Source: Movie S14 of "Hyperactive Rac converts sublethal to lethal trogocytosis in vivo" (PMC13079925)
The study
The authors express an activated form of Rac, Rac G12V, in border cells, a small group of somatic follicle cells in the fly egg chamber, and study how these cells interact with the much larger germline nurse cells. An egg chamber contains 15 nurse cells and one oocyte, surrounded by follicle cells.

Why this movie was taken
It is the control (slboGal4; UAS-LacZ, labelled LacZ) for a matching movie with Rac G12V. The egg chamber is imaged live, probably at stage 9 (the caption does not give the stage). Green: border cell membranes (slbo4x-PH-EGFP). Blue: nuclei (Ubi-Histone-RFP). Magenta: Lysotracker deep red, a dye that fluoresces in acidified compartments. Single merged panel; each frame is a maximum z-projection, taken every 3 min; the printed clock runs from 0 to 177 min. Scale bar 20 µm.

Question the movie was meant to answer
In a control egg chamber, where is Lysotracker signal found among the border cells, other follicle cells and germline, and does it change over time?

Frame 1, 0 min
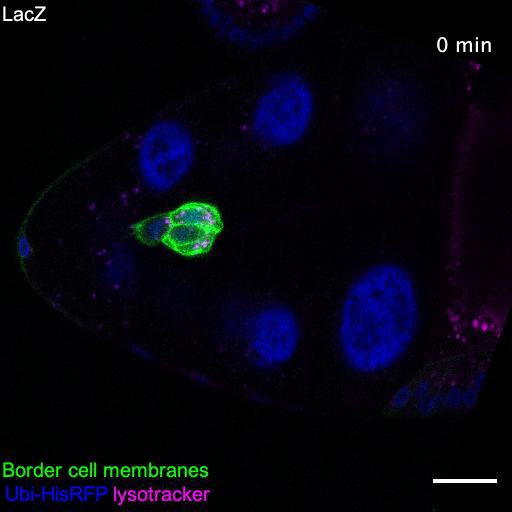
The border cells are partway through their migration, having left the anterior epithelium to squeeze between the germline nurse cells toward the oocyte. They form a compact cluster outlined by PH-EGFP, roughly halfway from the anterior tip to the oocyte boundary, with a dimmer cell trailing behind. The large histone-labelled nuclei around them belong to polyploid nurse cells, which supply the oocyte; the tiny nucleus at the tip belongs to the thin follicular covering, and smaller follicle cells line the oocyte's side.

In other work, guidance receptors activate Rac toward the front of the cluster, driving actin-based protrusions while the cells hold onto nurse cells through E-cadherin. This LacZ control keeps normal Rac regulation, so it sets the baseline for acidified compartments when border cells merely crawl between nurse cells.

Lysotracker already marks several small puncta inside the border cells, so acidic organelles, probably late endosomes and lysosomes, are part of their ordinary physiology. Sparse puncta also lie around the anterior nurse cells, though in a projection some could belong to overlying stretched follicle cells. The oocyte has a faint peripheral band and brighter vesicles near one corner, possibly endocytic or yolk-related. Nurse cell nuclei look intact, and none is enriched for Lysotracker.

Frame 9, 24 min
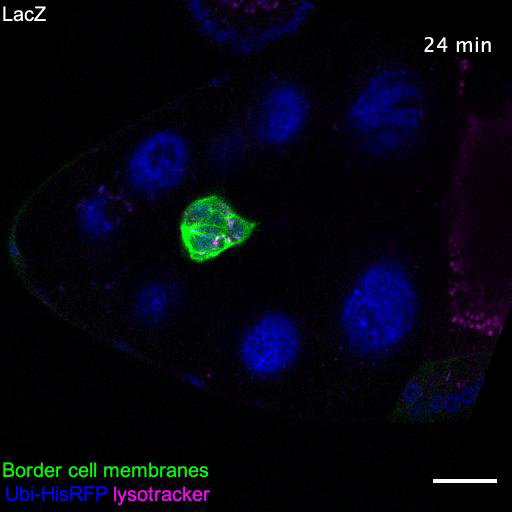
The border cells advance toward the oocyte as a group while changing their arrangement. For the first 9 min the cluster stays compact and gains little ground. By 15 min a cell protrudes at the front, and by 24 min it forms a tapered leader with its own nucleus, its tip about 10 µm closer to the oocyte. The dimmer trailing cell no longer sticks out, so the rear is now rounded. Probably Rac-driven actin protrusion at the front, gripping nurse cells through E-cadherin, is coupled to myosin-driven retraction behind. A jump in focal plane around 12 min, when several nurse cell nuclei change together, means the leader may partly have come into view and the trailing cell partly left it.

Lysotracker puncta stay inside the border cells and shift with them, now clustering near the leader's contact with its followers, but the cells' dye signal dims by about a quarter while their PH-EGFP holds steady. Anterior puncta dim by a similar amount and the oocyte's brightest vesicles somewhat, so bleaching, dye loss or the focus change explains this better than a fall in border cell acidity. Nurse cell nuclei remain unlabelled by the dye. Ordinary migration therefore shows no sign of heightened acidification here.

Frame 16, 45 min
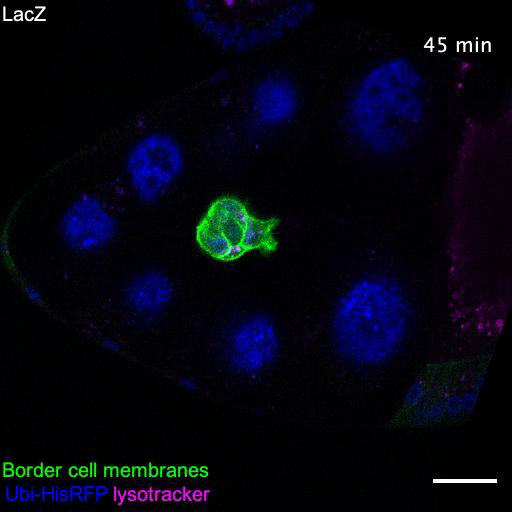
The border cells withdraw one front protrusion and build another, so their advance runs in cycles. The tapered leader shortens by about 3-4 µm and the cluster is nearly round by 30 min. By 36 min a narrow process extends toward the oocyte, broadens by 39 min, and forks by 45 min on a front cell whose nucleus lies just behind it. Meanwhile the rear creeps forward about 5 µm. Probably guidance signalling reactivates Rac locally, and the two lobes probe the nurse cell interfaces ahead. Nurse cell nuclei change focus between 30 and 36 min, so I cannot tell whether the same cell leads again or a neighbour takes over.

Lysotracker puncta stay inside the border cells, mostly along the leader-follower contact and one flank, with no sustained rise. This redistribution could reflect organelle transport or cell rearrangement. The forked front carries little dye, nurse cell nuclei remain unlabelled, and the oocyte's vesicles persist, so renewed protrusion has not come with greater acidification.

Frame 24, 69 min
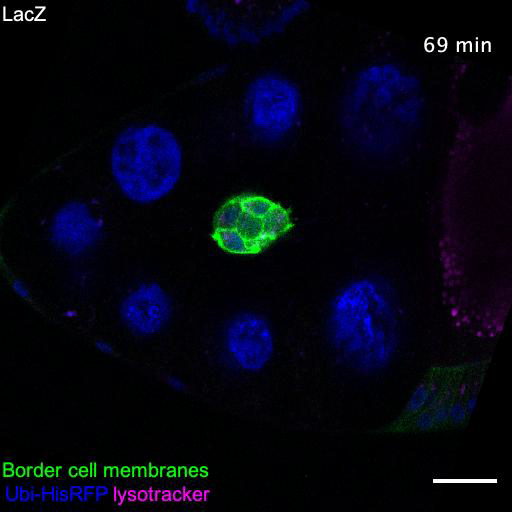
The border cells finish one extend-and-retract cycle and try a brief second one before the leader is drawn back against its followers. The fork resolves by 48 min into a single blunt lobe, which stays out until about 57 min and is pulled in by 60 min. At 63 min the same front cell shoots out a narrow process of about 4 µm that is already lost by 66 min, and by 69 min the cells form a compact oval with only short spikes. Meanwhile the rear moves forward about 5 µm, and the front ends about 5 µm further on, so the retractions did not cost the group ground. Probably neither protrusion held its grip on nurse cells for long, while actomyosin contraction brought the body up. The cell profile enclosed by others could be a polar cell, the non-migratory pair border cells carry, but the markers cannot confirm this.

Lysotracker puncta brighten in two flank cells around 57-60 min, then lose about two-thirds of their signal by 69 min although the cells' PH-EGFP stays steady. Nurse cell nuclei change focus late, so this may not be organelle loss. Nurse cell nuclei stay unlabelled, while follicle cells beside the oocyte also carry sparse puncta, so acidic organelles are not peculiar to border cells.

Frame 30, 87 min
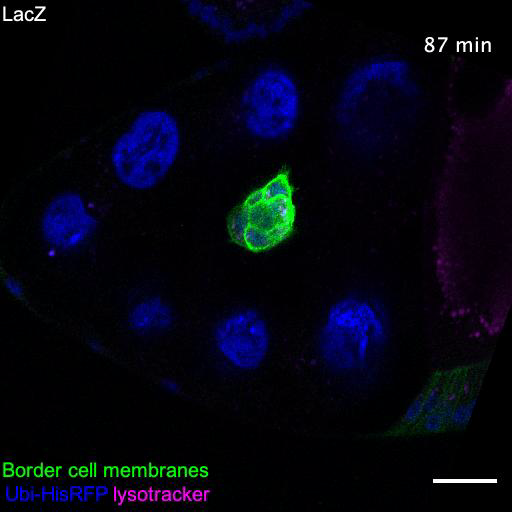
The border cells now steer sideways: a flank cell takes over as the most prominent protruding cell. From 75 min it pushes out obliquely, and by 81-87 min it forms a tapered process with its nucleus behind, its tip about 8 µm to the side of the former axis. That side faces the oocyte corner holding a round, dye-free body that is probably the oocyte nucleus, so it is probably dorsal. The oocyte-facing side makes spikes at 78 min and a small knob at 81 min, but both are gone by 87 min. The rear closes up about 5 µm while the front gains little ground, so this is mostly reorientation. Probably protrusive Rac activity has shifted between cells, perhaps toward a gap between nurse cells. In other work, Gurken from the oocyte nucleus turns border cells dorsally, but at short range near the oocyte (PMC13128136); here they are still about 40 µm away.

Lysotracker puncta are sparse at 69-78 min, then reappear in the cell facing the oocyte by 84-87 min, staying dimmer than at the start; the new protrusion carries little dye. Refocusing may contribute. Nurse cell nuclei remain unlabelled, with bright puncta only beside an anterior one. Changing direction therefore changes where acidic organelles are seen, without raising them above earlier levels.

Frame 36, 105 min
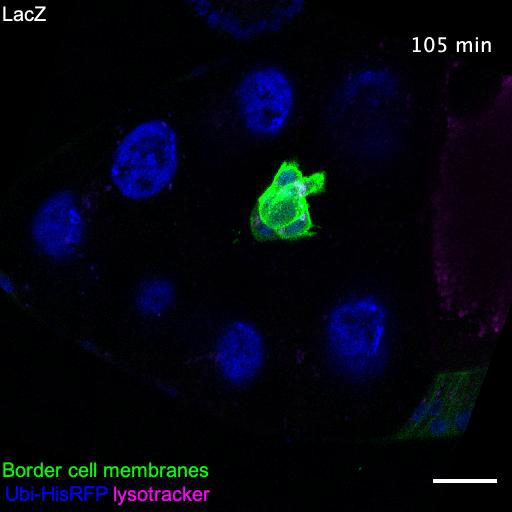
The border cells add a protrusion toward the oocyte without giving up the sideways one, so the whole group moves obliquely. The flank process persists through 93 min and is blunter by 96 min, but by 105 min its cell reaches about 2 µm further sideways than at 87 min. At 99 min a ragged new process appears on the oocyte-facing side with a smaller knob lower down, and by 105 min the process is a stout, blunt arm reaching about 5 µm beyond the group. The rear advances about 7 µm, and the group's centre moves about 7 µm toward the oocyte and 3 µm toward the side of the probable oocyte nucleus. Probably two cells now have strong Rac activity, and their combined pull sets the oblique path. From about 96 min PH-EGFP specks stay behind as the rear leaves, perhaps membrane from torn retraction fibres.

Lysotracker puncta remain in several border cells, including a bright group near the new arm's base, but the arm's tip carries little dye. Puncta around anterior nurse cells change along with focus, their nuclei remain unlabelled, and the oocyte's vesicles persist but are dimmer. Faster advance therefore brings no clear rise in acidification.

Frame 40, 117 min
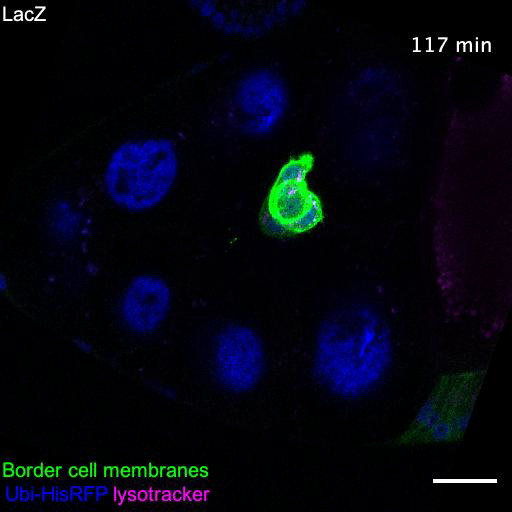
The border cells withdraw the stout arm and hand protrusion back to the flank cell, so the oocyte-facing cell did not become a lasting leader. The arm is blunter by 108 min and gone by 114 min, while the flank cell extends a ragged tip that by 117 min hooks toward the oocyte. Below it, another cell trades its spikes for a rounded bulge. The rear moves up about 3 µm and the front gains nothing, so advance slows. Probably Rac-driven protrusions compete until one finds firm hold on nurse cells. The enclosed cell looks rounder, perhaps as its neighbours rearrange. The shed PH-EGFP specks stay where the rear left them without a distinct Lysotracker punctum, which favours membrane left on the path over acidified debris, though they are too small to exclude a faint signal.

Lysotracker puncta brighten again, now beside the flank cell's nucleus and in the enclosed and front cells; the arm's organelles may have retreated with it. PH-EGFP and histone signal in the group also rise a little, so a shift in depth probably contributes. A string of puncta appears beside an anterior nurse cell as its nucleus leaves focus, so new acidification cannot be inferred there. Nurse cell nuclei stay unlabelled.

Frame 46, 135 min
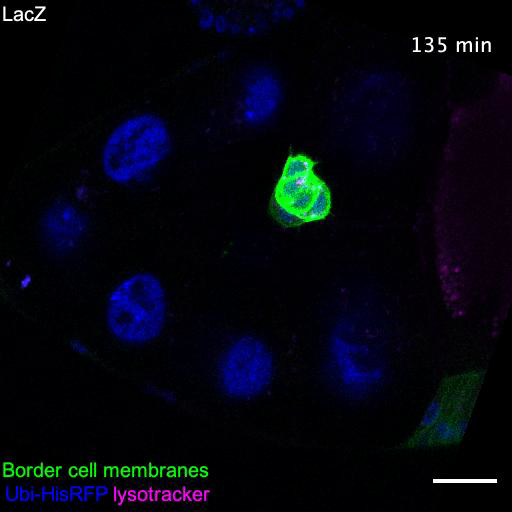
The border cells withdraw the hooked flank process without replacing it by another large one, and their advance stays slow, with rear and front gaining only about 2-3 µm. The hook shortens by 120 min and is gone by 123 min. The same cell then sprouts ragged spikes at 126 min, but by 129 min it is blunt again and keeps only fine spikes to 135 min. The oocyte-facing cell makes just a brief spike around 123 min. Probably Rac still drives small exploratory protrusions, but none gains enough grip on nurse cells to pull the group. The enclosed cell loses its round outline from about 129 min, perhaps as neighbours press in or the group rotates.

Lysotracker puncta persist at the flank-enclosed cell contact, without a further rise. The shed PH-EGFP specks dim in place, still without a distinct punctum. Small bright bodies beside the most anterior nurse cell nucleus at 123-129 min, and one near the anterior edge at 135 min, carry Lysotracker and strong histone-channel signal. The oocyte's vesicles carry almost none, so dye bleed-through is unlikely; they could be lysosomes holding histone-RFP, in the nurse cell or a stretched follicle cell. They come and go between frames, so focus or movement decides when they are seen. Nurse cell nuclei remain unlabelled.

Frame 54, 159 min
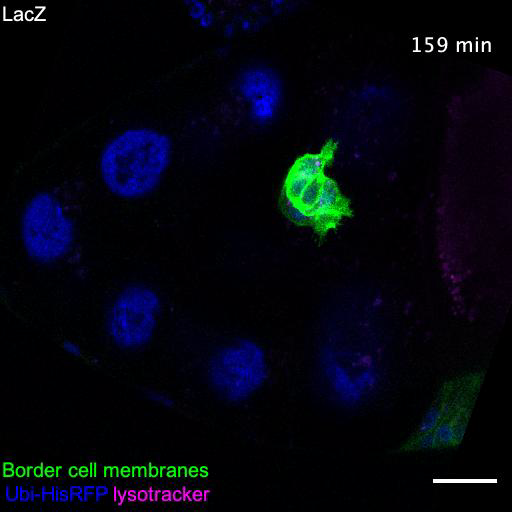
The border cells return to large protrusions, now with two cells reaching out at once. Until 144 min the group stays compact with fine spikes. Spikes enlarge at the oocyte-facing side by 147-150 min, forming a ruffled lobe by 156 min that spreads into a ragged fan at 159 min. The flank cell, meanwhile, extends an arm hooking toward the oocyte, faint at 153 min and clear at 159 min, leaving a concave front, perhaps around a bulging nurse cell. Rac activity is probably high in both cells, their pulls competing: the front reaches about 6-7 µm further but the rear gains only about 3 µm. Two elongated profiles lie side by side inside, making a polar cell pair more plausible.

Lysotracker puncta persist in the border cells to about 150 min, then fewer are visible; one remains near the flank arm's base. Histone and PH-EGFP signal in the group also fall, so depth probably contributes. From about 138 min more puncta appear around posterior nurse cells, brighter there than at any earlier time and some overlapping a crescent-shaped nucleus in projection, so cytoplasmic or overlying follicle cell organelles are likelier than nuclear acidification. That nucleus is leaving focus, so new acidification cannot be claimed. Near the anterior edge a bright body fades by 138 min, but one like it is back at 141 min, so it had probably only moved or left focus.

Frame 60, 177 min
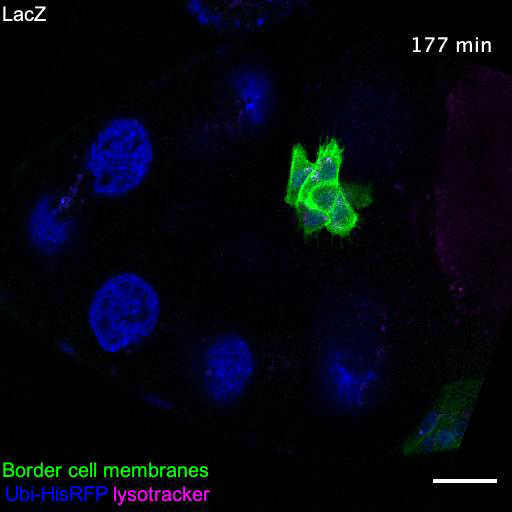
The border cells loosen from a compact group into several outward-pointing lobes, and the rear stalls, gaining only about 1-2 µm. The ragged fan shrinks by 162 min, and the flank arm broadens into a blunt, spiky lobe by 168 min. Beside it a rear-flank cell separates by 165 min and draws out sideways. From 165 min a dim process extends toward the oocyte, reaching about 6 µm beyond the earlier front by 177 min, while fine spikes line the opposite flank. Probably several cells are protruding and pulling on different nurse cell surfaces, so reach is not turned into movement. Nurse cell nuclei change focus around 168 min, so new lobes may partly be cells coming into view. Only one rounded central profile is now clear, leaving the polar cell pair unconfirmed.

Lysotracker stays low in the border cells: a few dim puncta remain near the flank lobe's base and its rear-flank neighbour, with no recovery after 159 min. PH-EGFP and histone signal in the group are low too, so depth and bleaching probably explain much of this. A string reappears between anterior nurse cells, and puncta persist around posterior ones, while the oocyte's vesicles look fainter. Nurse cell nuclei remain unenriched. Acidification stays punctate, with no rise as the group spreads.

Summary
Border cells migrate as a cohesive group between polyploid nurse cells toward the oocyte. In other work, guidance receptors activate Rac to drive protrusion (PMC9556596), E-cadherin grips the nurse cells, and actomyosin pulls up the rear; none of these is labelled here.

At 0 min the group is compact, with one dimmer cell trailing. Protrusions then cycle and change position: a leader at 15-24 min, a forked front at 45 min, a sideways arm at 81-87 min and an added oocyte-facing arm at 105 min. The flank cell is prominent again at 117 min, the group rounds up by 135 min, two regions protrude at 159 min, and several lobes spread by 177 min. Between about 60 and 130 min the whole group also shifts about 11 µm sideways, toward the oocyte corner holding the probable oocyte nucleus.

The gap between border cells and oocyte shrinks from about 70 µm to 33 µm by 105 min, then only to about 20 µm by 177 min, so advance slows and the oocyte is not reached. About 5 µm of the closure is the oocyte boundary moving anteriorly. Probably the later protrusions compete or lack grip; slower late migration is also usual (PMC13128136). Lysotracker-positive organelles travel with the border cells throughout. No nurse cell nucleus condenses or is engulfed, but without a germline membrane marker small bites of nurse cell would go unseen. In another control movie of this study (Movie S1), border cells do contain nurse cell membrane puncta, so some acidic organelles here may be digesting such material.

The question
The movie answers location fairly clearly and change over time only partly. Lysotracker marks discrete puncta inside the border cells, sparse puncta in follicle cells beside the oocyte (0 and 45 min), and puncta around nurse cells, some possibly in overlying stretched follicle cells. The oocyte carries a faint peripheral band and vesicles, brightest at 0 min. Nurse cell nuclei are not visibly enriched, although puncta overlap or adjoin some in projection. In the matching Rac G12V movie, border and follicle cells are filled with Lysotracker from its first frame, unlike here, though display settings may differ.

Border cell signal never exceeds its starting level. It falls by about a third over the first 36 min, is low at 66-100 min, partly recovers at about 115-150 min, and is lowest at 159-177 min. The recovery and final fall accompany similar changes in PH-EGFP and histone signal, so depth probably explains much of them; the early fall does not, and bleaching or dye loss is likely. Oocyte vesicles fade steadily. Anterior nurse cell puncta are brightest at 0 min, whereas posterior ones become more conspicuous from about 138 min as their nucleus leaves focus. None of this can be read as changed acidification, and one egg chamber cannot establish a general baseline.

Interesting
1. Follicle cells beside the oocyte gain PH-EGFP about fourfold, barely visible at 0 min but clear by 45 min and strong by 105-135 min, and their leading edge draws back about 8 µm toward the oocyte between 90 and 144 min. They could be centripetal cells, in which slbo drivers are known to be active (PMC7589894). I am moderately confident, since drift may bring them into focus. A nuclear slbo reporter, imaged through the full depth with a constitutive membrane marker, would test this.

2. The border cells leave PH-EGFP specks behind (96-135 min) that stay among the nurse cells, dim, and show no distinct Lysotracker. They could be torn retraction fibres, either extracellular or taken up without acidification. In Movie S1 a similar speck stays on the boundary between two nurse cells for about 30 min, which favours membrane left between cells. I am fairly sure they were shed, but unsure of their fate. A germline membrane marker plus a pH-sensitive tag in border cells would show whether nurse cells internalise them.

3. The sideways shift begins while the border cells are still about 45 µm from the oocyte. In other work the dorsal turn toward the oocyte nucleus is driven by short-range Gurken near the oocyte (PMC13128136). The early shift could be a weak dorsal cue or simply the path left open by nurse cell packing. Confidence is low to moderate, because the oocyte nucleus is only inferred. Tracking many clusters with labelled nurse cell membranes, with and without border cell EGFR, would separate the two.

